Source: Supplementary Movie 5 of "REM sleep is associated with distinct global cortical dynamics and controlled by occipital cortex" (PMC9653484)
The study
The authors image calcium activity across the whole dorsal cortex of head-fixed mice that sleep under a widefield microscope, with EEG and EMG to score wakefulness, NREM and REM sleep, and use optogenetics to test whether cortical activity affects sleep states.

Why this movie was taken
It shows cortical activity during REM sleep in one mouse; Movie 4 shows another mouse. Thy1-GCaMP6s mice express the calcium sensor GCaMP6s in pyramidal neurons, imaged through the intact, transparent skull. Single panel labelled REM, with the two hemispheres one above the other; which end is anterior is not marked. Colour shows fluorescence change (ΔF/F0), apparently yellow for higher and blue for lower; no colour bar is given. The paper's processing removes signal common to the whole cortex, so values are probably relative. Blood vessels were not masked and can show as lines. Acquired at 10 Hz and replayed in real time; 261 frames, so about 26 s if each frame is one image. No clock or scale bar.

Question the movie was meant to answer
How is activity distributed over the dorsal cortex during REM sleep, and how does it change from moment to moment?

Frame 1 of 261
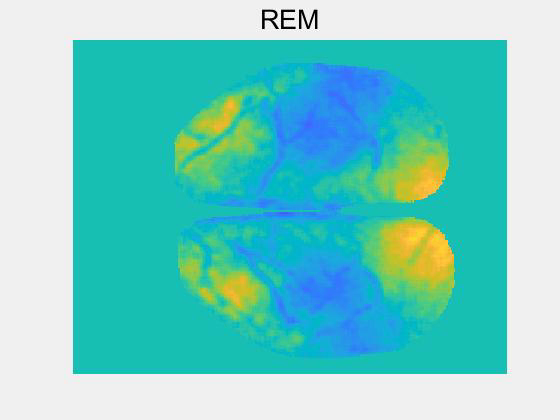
The system is the dorsal cortex of a sleeping mouse, a sheet of motor, somatosensory, visual and midline association areas in two hemispheres linked by the corpus callosum. When pyramidal neurons fire, calcium enters and GCaMP6s brightens. Each pixel pools many cells and their processes, and the sensor's slow decay blurs individual spikes. In REM sleep, brainstem and basal forebrain cholinergic input keeps the cortex activated, as EEG shows, while muscle tone is suppressed and sensory input has little effect. The movie asks whether that activation is shared evenly across areas or concentrated in some, and how it shifts from moment to moment.

At this instant activity is unevenly distributed. Pyramidal populations are relatively active at both ends of each hemisphere, strongest near the midline at the broader end, while a large central and lateral territory is relatively low. The tapering outline suggests that the broader end is posterior, so the active region is probably occipital and retrosplenial cortex and the quiet one largely somatosensory. The pattern is roughly mirrored between hemispheres, consistent with callosal coupling or shared subcortical drive. Because cortex-wide signal was probably removed, low values mean below the cortical average, not silence; the dark branching lines are vessels.

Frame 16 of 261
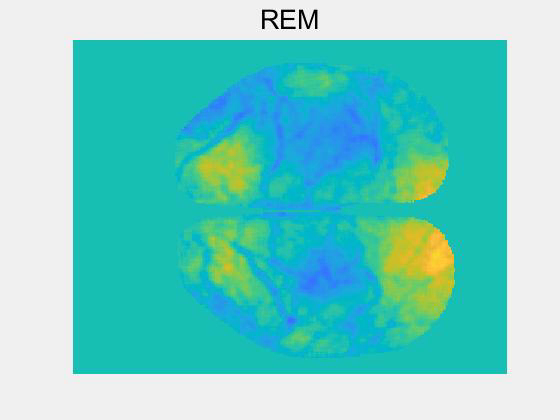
The occipital and retrosplenial populations produce a brief surge within sustained activation: their signal dips slightly, climbs over a few tenths of a second, peaks about 0.8 to 1 s into the movie, then falls back by 1.5 s. Both hemispheres take part, but one rises higher and over a wider area, so the drive is shared without being equal. The speed of the rise favours a burst of pyramidal firing over slow blood-flow change, and the fall may partly reflect GCaMP6s decay. The source is probably thalamic or hippocampal-retrosplenial input, though this movie cannot tell.

The frontal populations split. Frontolateral cortex peaks at about 0.2 s and drops to or below the cortical average as the posterior cortex rises. A medial frontal patch instead builds until about 0.6 s and stays active through the posterior peak, so frontal and posterior cortex are not simple opposites. Late on, a small far-lateral zone brightens in both hemispheres. The central, probably somatosensory, territory reaches its lowest value at the posterior peak only in the weaker hemisphere; subtracting the cortex-wide signal could create some of that opposition.

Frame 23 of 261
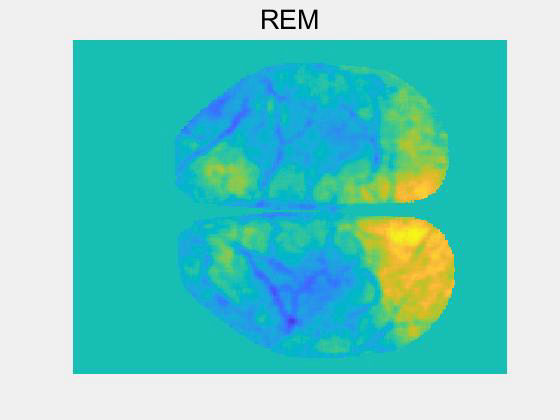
The posterior cortex fires a second surge, organised differently from the first. Occipital signal keeps falling until about 1.6 s. It then climbs along the midline, probably in retrosplenial cortex, and within 0.2 to 0.3 s most of the occipital territory is active too. By 2.2 s activity covers more of the posterior cortex than at the first peak but is not yet stronger overall. The strongest population has shifted from the posterior pole to this medial strip, so successive surges do not simply repeat one pattern. Both hemispheres join and extend activity forward along the midline, but the same hemisphere again dominates; lateral occipital cortex in the other starts rising at nearly the same time but stays much lower. Retrosplenial and visual areas are reciprocally connected, so medial activity could recruit its neighbours, although shared thalamic or hippocampal drive would look similar.

The active zone stops sharply at its front edge, probably an areal border with somatosensory cortex, which stays low. The medial frontal and far-lateral populations fade during the surge, again partly a possible effect of subtracting the cortex-wide signal.

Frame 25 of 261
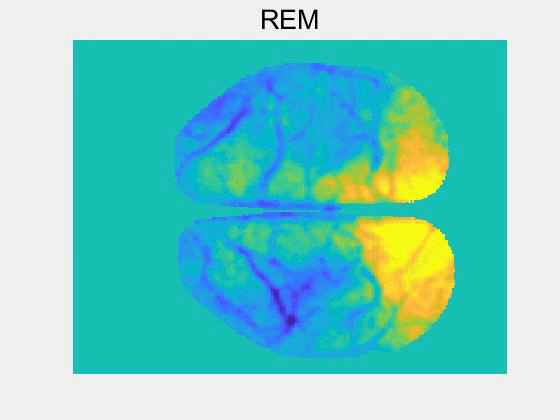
The second posterior surge is still building, and over these 0.2 s it intensifies mainly within territory already active. Retrosplenial and adjacent medial occipital populations climb fastest, and the strongest zone widens sideways from the midline in the dominant hemisphere, fitting progressive recruitment of medial visual areas. The other hemisphere is catching up at its medial posterior pole, while its lateral occipital cortex still lags. It also carries activity farther forward along the midline than its partner, so hemispheric dominance differs between areas. That argues for shared drive shaped by local circuits rather than one side simply scaling the other. The display now looks saturated at the strongest sites, so their true peaks cannot be compared.

The front border barely moves, which weakens the idea of a wave sweeping across cortex, although vessels along parts of it may sharpen its appearance. Medial frontal patches fade further and parts of the central and frontolateral cortex dip, which could again partly reflect removal of the cortex-wide signal.

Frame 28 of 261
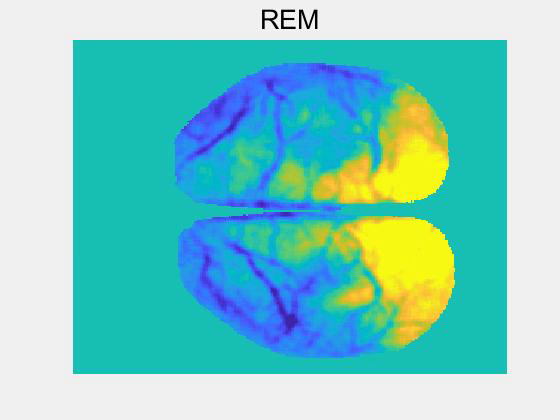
The posterior surge keeps growing for another 0.3 s and now recruits populations beyond its front border. The lagging hemisphere largely catches up: strong activity spreads over its medial occipital cortex, and its lateral occipital cortex rises too. This delayed convergence fits shared drive plus callosal or local recruitment, though display saturation hides any remaining difference in peak.

In the dominant hemisphere, a wedge of cortex just ahead of the lateral occipital border switches from faint to strongly active within about 0.2 s, then extends slightly forward. It is probably a higher visual or posterior parietal area, or posterior barrel cortex; a vessel may exaggerate its separation from the occipital zone. The opposite hemisphere shows no comparable patch, which argues for area-specific recruitment. It also qualifies my earlier view that cortex ahead of the border simply stays low.

Patches along the midline, midway forward, brighten more modestly on both sides, possibly retrosplenial and medial motor cortex. Frontolateral cortex falls further. Vessels, which carry little sensor, darken sharply at the same time, so the cortex-wide signal being subtracted is probably rising and much of the frontolateral fall may be produced by that subtraction.

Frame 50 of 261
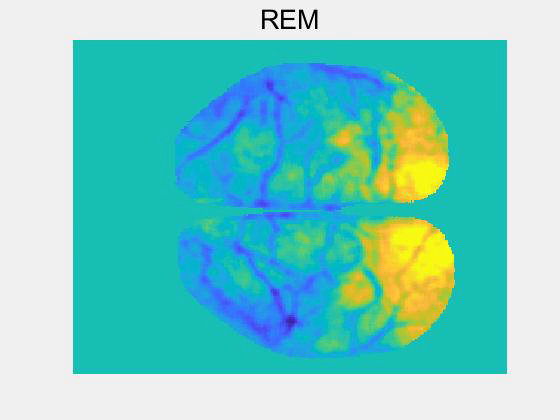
The posterior cortex sustains its surge for roughly 1.5 s, as two pulses, and then starts to subside. Retrosplenial and medial occipital populations stay at the display ceiling until about 4.5 s, but the area at the ceiling shrinks near 3.3 s and grows again by about 3.6 s on both sides, and lateral occipital cortex dips and recovers with it. By 4.9 s only smaller cores near the posterior pole remain there, and the midline populations farther forward have weakened. GCaMP6s decay and saturation could stretch the apparent plateau, but decay cannot produce the second pulse, and the patch ahead of the dominant hemisphere's occipital border keeps strengthening until about 4.3 s, so repeated firing is more likely than one burst.

From about 4.2 s, the opposite hemisphere activates a patch in roughly the mirror position, which becomes a distinct focus as nearby medial activity fades. This corrects my one-sided reading: the matching area joins about 1.5 s later. That is far longer than callosal conduction, so shared drive reaching each side's threshold at different times, or slow local build-up, is more plausible.

Frontolateral cortex moves back toward average as the posterior surge wanes, which subtraction of the cortex-wide signal could partly produce.

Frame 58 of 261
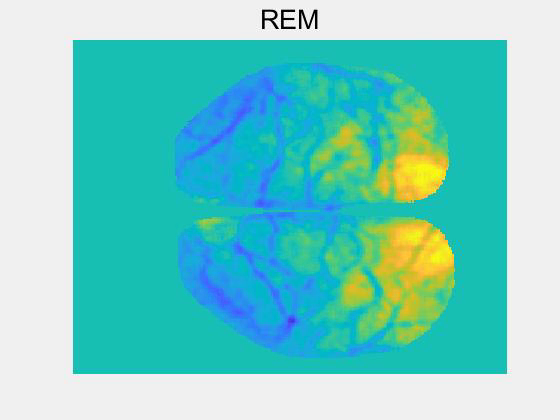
The posterior surge winds down unevenly over this 0.8 s, while activity holds or spreads in the parietal territory ahead of it. Lateral occipital populations weaken on both sides, and the medial posterior cores shrink. The dominant hemisphere's core loses most of its saturation while its partner's holds up better, so the hemispheric difference narrows. GCaMP6s clearance alone should dim neighbouring areas at similar fractional rates, so the persistent cores probably still receive drive, although clipping hides their earlier peaks.

In the non-dominant hemisphere, the late-recruited focus, probably posterior parietal or higher visual cortex, dims slightly as surrounding and more medial cortex brightens, leaving a broader active field. Its counterpart stays active with little change. This fits local recruitment outlasting the occipital drive.

A small medial frontal patch beside the midline brightens in the dominant hemisphere; the midline edge and vessels brighten over the same interval, so it may owe more to the sinus and a falling cortex-wide signal than to frontal firing. Central frontal patches fade on both sides. Lateral central cortex in the other hemisphere rises modestly, which subtraction of the cortex-wide signal could partly produce. Frontolateral cortex remains low, so its earlier move toward average is not becoming a frontal surge.

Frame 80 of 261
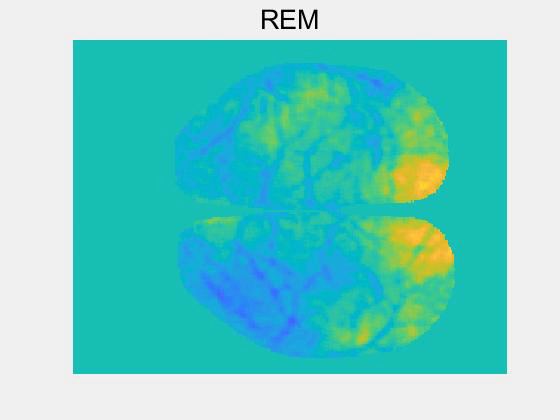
The posterior surge contracts to its medial occipital and retrosplenial cores while the two hemispheres diverge farther forward. The dominant hemisphere's parietal focus fades within about 0.4 s and its counterpart also weakens, yet the cores stay active for the full 2.2 s. This corrects my suggestion that parietal recruitment outlasts the occipital drive. The cores partly recover around 7.2 to 7.5 s before dimming again, which points to renewed firing rather than GCaMP6s decay alone.

In the non-dominant hemisphere, a lateral central focus, probably barrel or nearby somatosensory cortex, appears at about 6.4 s and gives way to broader, modest activity reaching forward. The other hemisphere's central and frontolateral cortex stays low, although a posterolateral patch brightens late. Subtracting one cortex-wide signal could not by itself create this left-right difference, so separate local or thalamic drive is likely. Sensory feedback from a one-sided REM twitch is possible, but untested here.

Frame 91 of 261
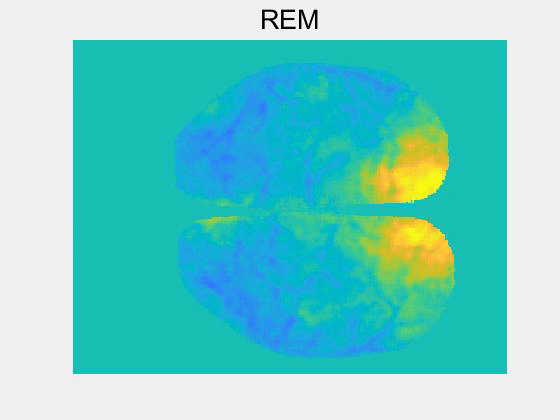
The medial occipital and retrosplenial populations fire a third posterior surge, and this time the previously non-dominant hemisphere is the stronger. Both cores dip slightly until about 8.3 s, then rise together, reaching half height near 8.6 s. The stronger core reaches the display ceiling at the posterior pole by 8.8 s, and activity spreads into more lateral occipital cortex and forward beside the midline. Its partner rises in a smaller medial zone while its lateral occipital cortex stays modest. My "dominant hemisphere" label therefore described the second surge and is not a fixed bias, such as unequal sensor expression or illumination. A shared, simultaneous drive weighted differently each time is more likely.

Just before the surge, the stronger hemisphere's lateral central focus, probably barrel or nearby somatosensory cortex, flares again near 8.3 s; it fades by 8.8 s as the posterior cortex rises, and the other side's posterolateral patch also fades. Meanwhile the opposite hemisphere's medial central cortex moves up toward average, so subtracting one cortex-wide signal cannot explain all of this. The brief one-sided somatosensory episode has apparently ended, returning the cortex to a more symmetric, posterior-weighted pattern.

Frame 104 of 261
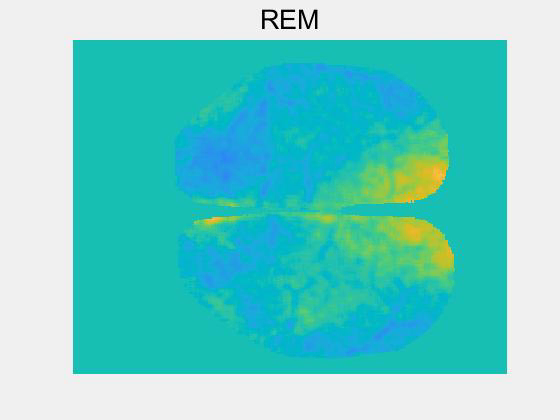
The third posterior surge subsides over this 1.3 s, while cortex farther forward becomes more active in one hemisphere. Occipital and retrosplenial populations fade gradually on both sides. The leading hemisphere, the one with the stronger third surge, keeps only a very small core near the display ceiling until about 10 s, then loses it, a slow fall that fits waning drive plus GCaMP6s decay.

In the partner hemisphere, activity extends forward through medial parietal cortex and into a central, probably somatosensory, territory from about 9.5 s, peaking near 10 s and largely persisting, even as its lateral occipital cortex drops. The leading hemisphere's central cortex rises only briefly, near 9.3 s. This corrects my view that the cortex was settling into symmetry: the one-sided central episode has reappeared on the opposite side, and uniform subtraction cannot explain that. Local or thalamic drive is likely.

Frontolateral edges rise on both sides late, which subtraction could partly produce. The partner's thin medial frontal strip also brightens, but both midline edges brighten with it while the vessels fade from view, so the strip is more likely the midline sinus uncovered by a falling cortex-wide signal than cingulate activity.

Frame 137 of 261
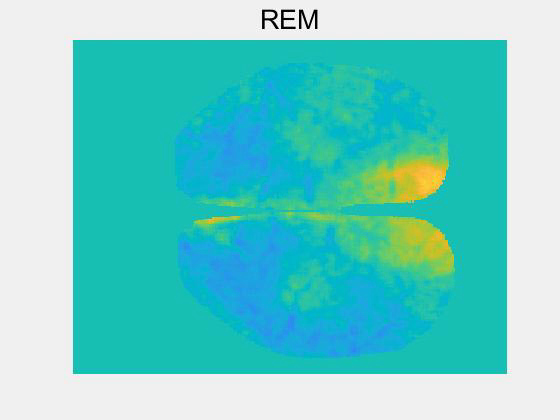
The medial occipital and retrosplenial populations fall to a trough, then fire a fourth surge from the same territory. Both sides weaken until about 11.4 s, when the map is flattest. By 12.0 s both cores have roughly doubled, though they stay well below the display ceiling and below the earlier surges; this is too fast a rise for slow blood-flow change. Activity stays high until about 13 s, longer than the rise, suggesting continued firing. The near-joint onset favours shared drive, probably thalamic or hippocampal-retrosplenial. The sides then part: the third surge's leader keeps a strong core while its partner's dims by 13.6 s.

The partner's central, probably somatosensory, activity shrinks to a small patch as its frontolateral cortex drops. The leader's central cortex rises modestly near 11 s, dips at 12.0 s, then recovers from 12.5 s while its occipital core stays strong, so simple posterior-central opposition from subtraction is not the whole story.

The partner's medial frontal strip stays bright even through the trough, and the midline edges of both hemispheres are raised at the same time, so it is probably sinus signal exposed while the cortex-wide signal is low, not sustained cingulate activity.

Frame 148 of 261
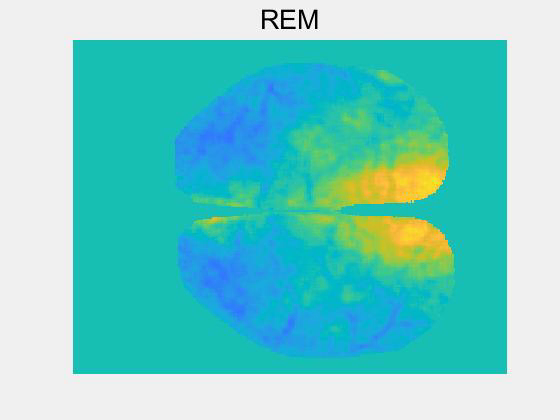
The retrosplenial and medial occipital populations re-intensify before the fourth surge has fully subsided, which points to renewed firing that GCaMP6s decay could not produce. The partner hemisphere's core, which had dimmed, begins recovering at about 14.0 s, and both sides rise most clearly in the last few tenths of a second. The hemispheric gap therefore closes again, supporting shared drive with shifting left-right weights. The active zone also lengthens forward beside the midline, especially in the leading hemisphere, into a strip whose position and shape fit retrosplenial cortex, while lateral occipital cortex changes much less.

The leader's central and parietal cortex strengthens alongside its occipital core. A small focus there stands out from about 14.3 s and softens by 14.7 s, while the partner's central patch breaks up and weakens. Frontolateral cortex drops on both sides, which may partly reflect subtraction.

The partner's medial frontal strip dims as the posterior cores climb and vessels begin to darken again, as expected if it is sinus signal moving inversely with the cortex-wide signal.

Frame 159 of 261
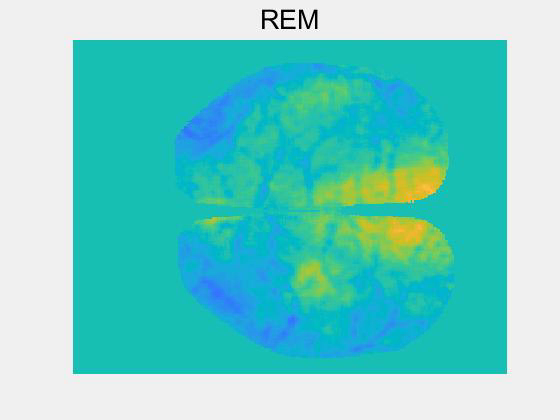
The renewed posterior surge holds for about half a second and then wanes, while somatosensory populations switch on at different sites in the two hemispheres. Both retrosplenial and medial occipital cores stay high, though short of the display ceiling, until about 15.4 s, then fade together by 15.8 s, which fits loss of a shared drive plus GCaMP6s decay. The partner's lateral occipital cortex rises modestly at about 15.2 to 15.4 s and falls again.

The leader's central and parietal activity dissolves while its core is still strong, so their joint strengthening was only brief. In the partner, a compact central focus, probably limb or barrel cortex, emerges within about 0.2 s near 15.6 s and persists. The leader then activates a broader, more lateral patch, perhaps barrel cortex. These sites are not mirror images, so separate thalamic or local drive is more likely than callosal copying; twitch feedback remains possible but untested.

The leader's frontal and medial central cortex rises broadly toward average as the posterior falls, which subtraction could partly produce.

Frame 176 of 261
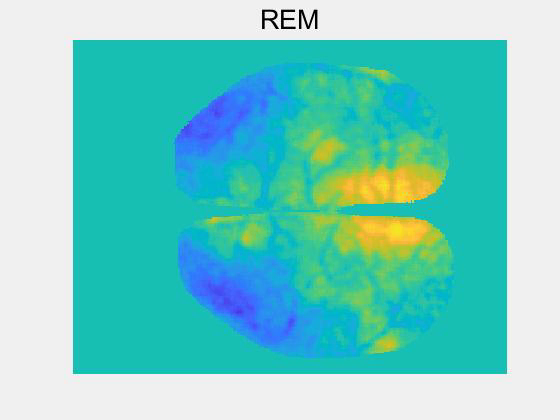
The retrosplenial populations build a fifth surge along the midline, while compact somatosensory sites fire one hemisphere after the other. The leader's lateral patch and a medial frontal rise on both sides peak near 16.1 s and fade. The partner's central focus fades by 16.2 s, flares over about 0.4 s to peak near 16.7 s, then disperses into broad, modest activity by 17.5 s. As it goes, the leader activates a small focus at roughly the mirror position from about 17.4 s, probably the matching limb or trunk area. This qualifies my claim that the central sites are not mirror images: the leader's earlier lateral patch was not, but this one nearly is. A lag of about 0.9 s is too long for callosal conduction alone, so separately timed thalamic or local drive is more likely.

Both medial strips climb together from about 16.5 s, supporting shared drive. The strongest zone on both sides has shifted forward from the posterior pole along the midline, into what is probably retrosplenial cortex, and lateral occipital cortex lags behind. The partner's medial frontal cortex, perhaps secondary motor, also lights a small focus, so subtraction does not impose a uniform frontal drop, although frontolateral cortex sinks on both sides.

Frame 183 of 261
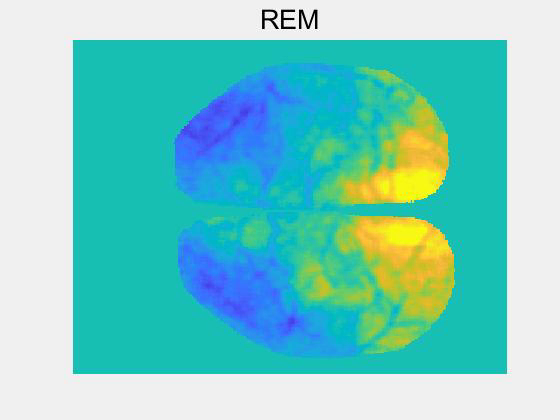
The fifth surge now spreads from the midline into lateral occipital cortex, probably much of primary visual cortex, on both sides. The medial cores, already active, reach the display ceiling between about 17.8 and 18.0 s. Over the same few tenths of a second lateral occipital populations switch on, broadly in the partner and from a patch near the posterior rim in the leader. This medial-first order recalls the second surge and fits local recruitment through retrosplenial-visual connections, but near-simultaneous bilateral onset also fits a shared thalamic drive arriving later. The leader's strongest zone returns to the posterior pole, so its forward shift into retrosplenial cortex was brief.

The leader's central focus fades by 18.0 s, while the partner sustains a central-parietal patch with a small core. Somatosensory or parietal activity therefore changes sides again, which uniform subtraction cannot explain. The partner's medial frontal focus weakens, and the leader's lateral central cortex sinks, possibly partly through subtraction.

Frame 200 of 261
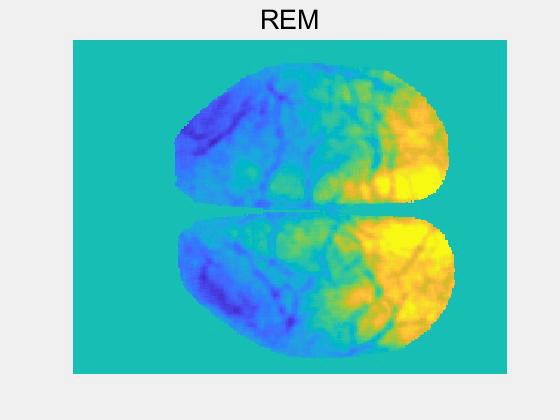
The fifth surge eases and then re-intensifies without a full trough, while a parietal focus in the partner rises ahead of the rebound. Both medial cores and the lateral occipital populations dim until about 19.0 to 19.3 s, then climb together, and by 19.9 s strong activity covers most of the occipital cortex, most intensely in the partner. Renewed shared drive fits this near-joint recovery.

The partner's central patch fades by 18.8 s, but a compact focus just ahead of its lateral occipital border, probably posterior parietal, higher visual or posterior barrel cortex, appears by 18.5 s. It persists through the dip, strengthens by 19.3 s, and widens into neighbouring cortex as the surge returns. The site resembles the wedge recruited during the second surge, but there it followed occipital activation, so it is not merely spillover.

The leader's medial frontal focus, perhaps secondary motor cortex, peaks near 19.0 s and fades during the rebound; subtraction could exaggerate that opposition.

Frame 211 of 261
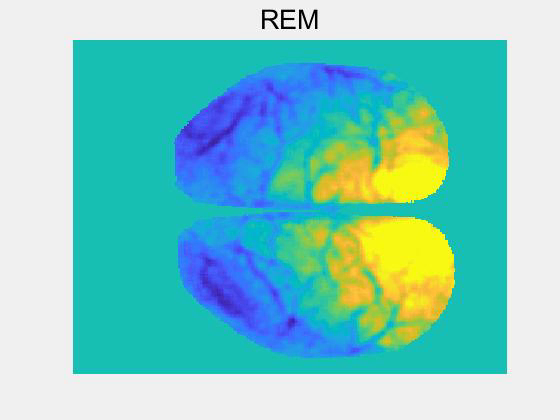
The fifth surge strengthens again, but its activity concentrates toward the midline and then recruits medial parietal cortex on both sides almost together. Between about 20.2 and 20.6 s the retrosplenial and medial occipital cores expand at the display ceiling, most widely in the partner. The most lateral occipital populations hold or fade, so this is a redistribution rather than a uniform gain. From about 20.6 s, cortex just ahead of both cores brightens, and by 21.0 s it is strongly active, probably medial parietal or higher visual cortex and more anterior retrosplenial cortex.

The core-first order fits local retrosplenial-parietal recruitment, while the bilateral timing favours shared thalamic or hippocampal drive; both may act. It contrasts with the earlier one-sided central foci, so parietal and central cortex can be engaged either way.

The partner's lateral parietal focus fades between about 20.1 and 20.5 s, so the widening I described did not last, but the same site fires again by 21.0 s as part of the new parietal field. Frontal cortex sinks further on both sides, and vessels stay dark, so subtraction of a large cortex-wide signal probably accounts for much of it.

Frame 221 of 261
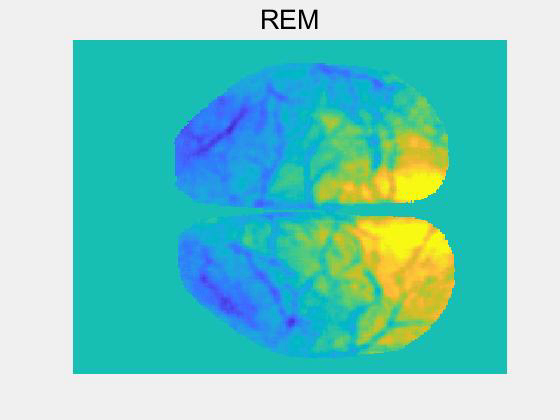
The fifth surge peaks and begins to subside, and this time occipital and parietal populations fade together. Until about 21.3 s the partner's core still spreads into lateral occipital cortex and its medial parietal and central cortex brightens farther forward. From about 21.5 s both cores shrink, faster in the partner's lateral occipital cortex, leaving medial posterior zones at the display ceiling by 22.0 s. Medial parietal activity dims on both sides over the same few tenths of a second. The shared, gradual decline fits waning common drive plus GCaMP6s decay. During the second surge, parietal foci lasted beyond the first occipital decline; here parietal activity seems more tightly tied to the posterior cores.

The partner's lateral central edge, perhaps lateral somatosensory cortex, rises modestly by 22.0 s. Frontolateral cortex on both sides and the leader's lateral central cortex also move toward average, so the map flattens. Subtraction of the cortex-wide signal could produce much of this rise, so it is weak evidence for frontal recruitment.

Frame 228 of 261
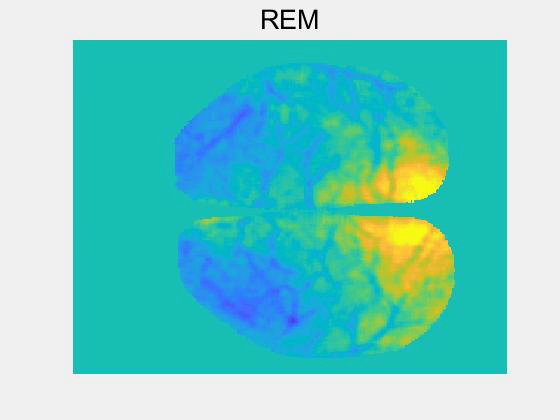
The fifth surge keeps subsiding over this 0.7 s, and the retrosplenial and medial occipital populations retain activity longest. Both cores shrink steadily while lateral occipital and medial parietal cortex fade on both sides; the retrosplenial strip ahead of each core falls more slowly and at a similar rate in the two hemispheres. The slow decline, with no rebound yet, fits weakening shared drive plus GCaMP6s decay, while the surviving cores probably still receive input.

The partner's thin medial frontal strip brightens from about 22.4 s as the vessels lose contrast. The strip dimmed when the posterior cores climbed near 14.7 s and recovers as they wane, which matches sinus signal moving inversely with the cortex-wide signal better than cingulate or secondary motor firing. The leader's frontolateral and lateral central cortex drifts toward average, without a distinct somatosensory focus.

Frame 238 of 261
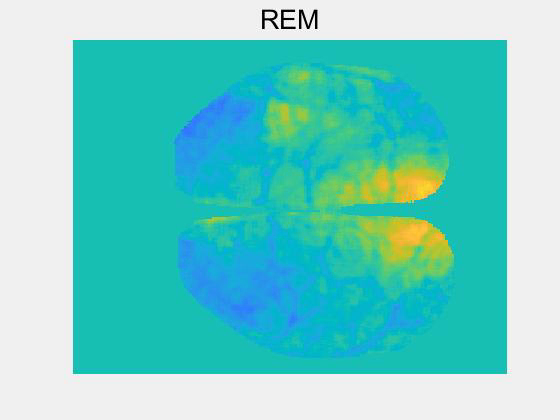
The leader's central cortex switches on a compact somatosensory population, probably limb or barrel cortex, as the fifth posterior surge loses strength. The site sits just above its surroundings at about 23.4 s and is clearly active by 23.7 s, with a smaller, weaker focus farther lateral. Its sharp front edge may be an areal border, though a vessel could exaggerate it. The partner's matching cortex stays below average, so uniform subtraction cannot explain the focus and separate thalamic or local drive is likely. One-sided central activity also appeared as the third and fourth surges waned, suggesting that sensory populations engage more readily when the posterior drive weakens, but earlier foci during surges show this is no strict rule.

Both retrosplenial and medial occipital cores decline gradually and have left the display ceiling by 23.7 s, while the partner's lateral occipital cortex falls to near average. This fits fading shared drive plus GCaMP6s decay. The partner's midline frontal strip stays bright, probably as sinus signal, and its frontolateral cortex drifts toward average, possibly through subtraction.

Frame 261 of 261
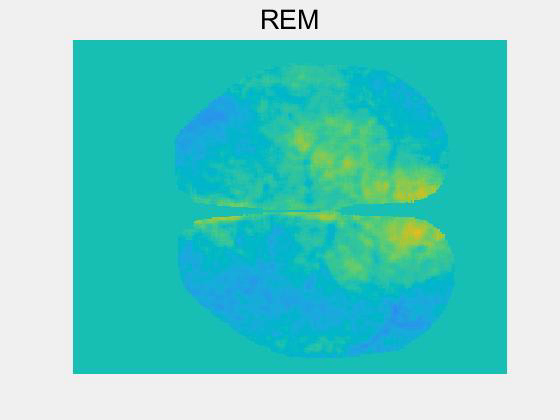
The fifth posterior surge ends unevenly, and activity shifts forward into parietal cortex. Both retrosplenial and medial occipital cores drop by 24.1 s, partly recover together at about 24.5 to 24.8 s, then fall by 25.2 s. The joint rebound suggests a last pulse of shared drive. At the end the partner keeps the clearer core, and both are much weaker.

The leader's compact somatosensory focus dims by 23.9 s, fires again near 24.2 s and disperses by about 24.8 s, so the site was engaged twice. Medial frontal patches edge above average on both sides near 24 to 24.5 s. The leader's medial central and parietal populations are modestly active from 25.2 s, ending as several small foci. The partner's parietal or higher visual cortex also rises, with a focus at about 25.6 s that soon softens. Parietal cortex is therefore not as tightly tied to the posterior cores as I suggested at the fifth surge's peak. Subtraction may exaggerate this shift, but its patchiness favours local or thalamic drive.

A far-lateral patch in the partner appears from 24.1 to 24.8 s, then fades. Over these 26 s, REM activation repeatedly favours retrosplenial and occipital cortex, with briefer, often one-sided engagement elsewhere.

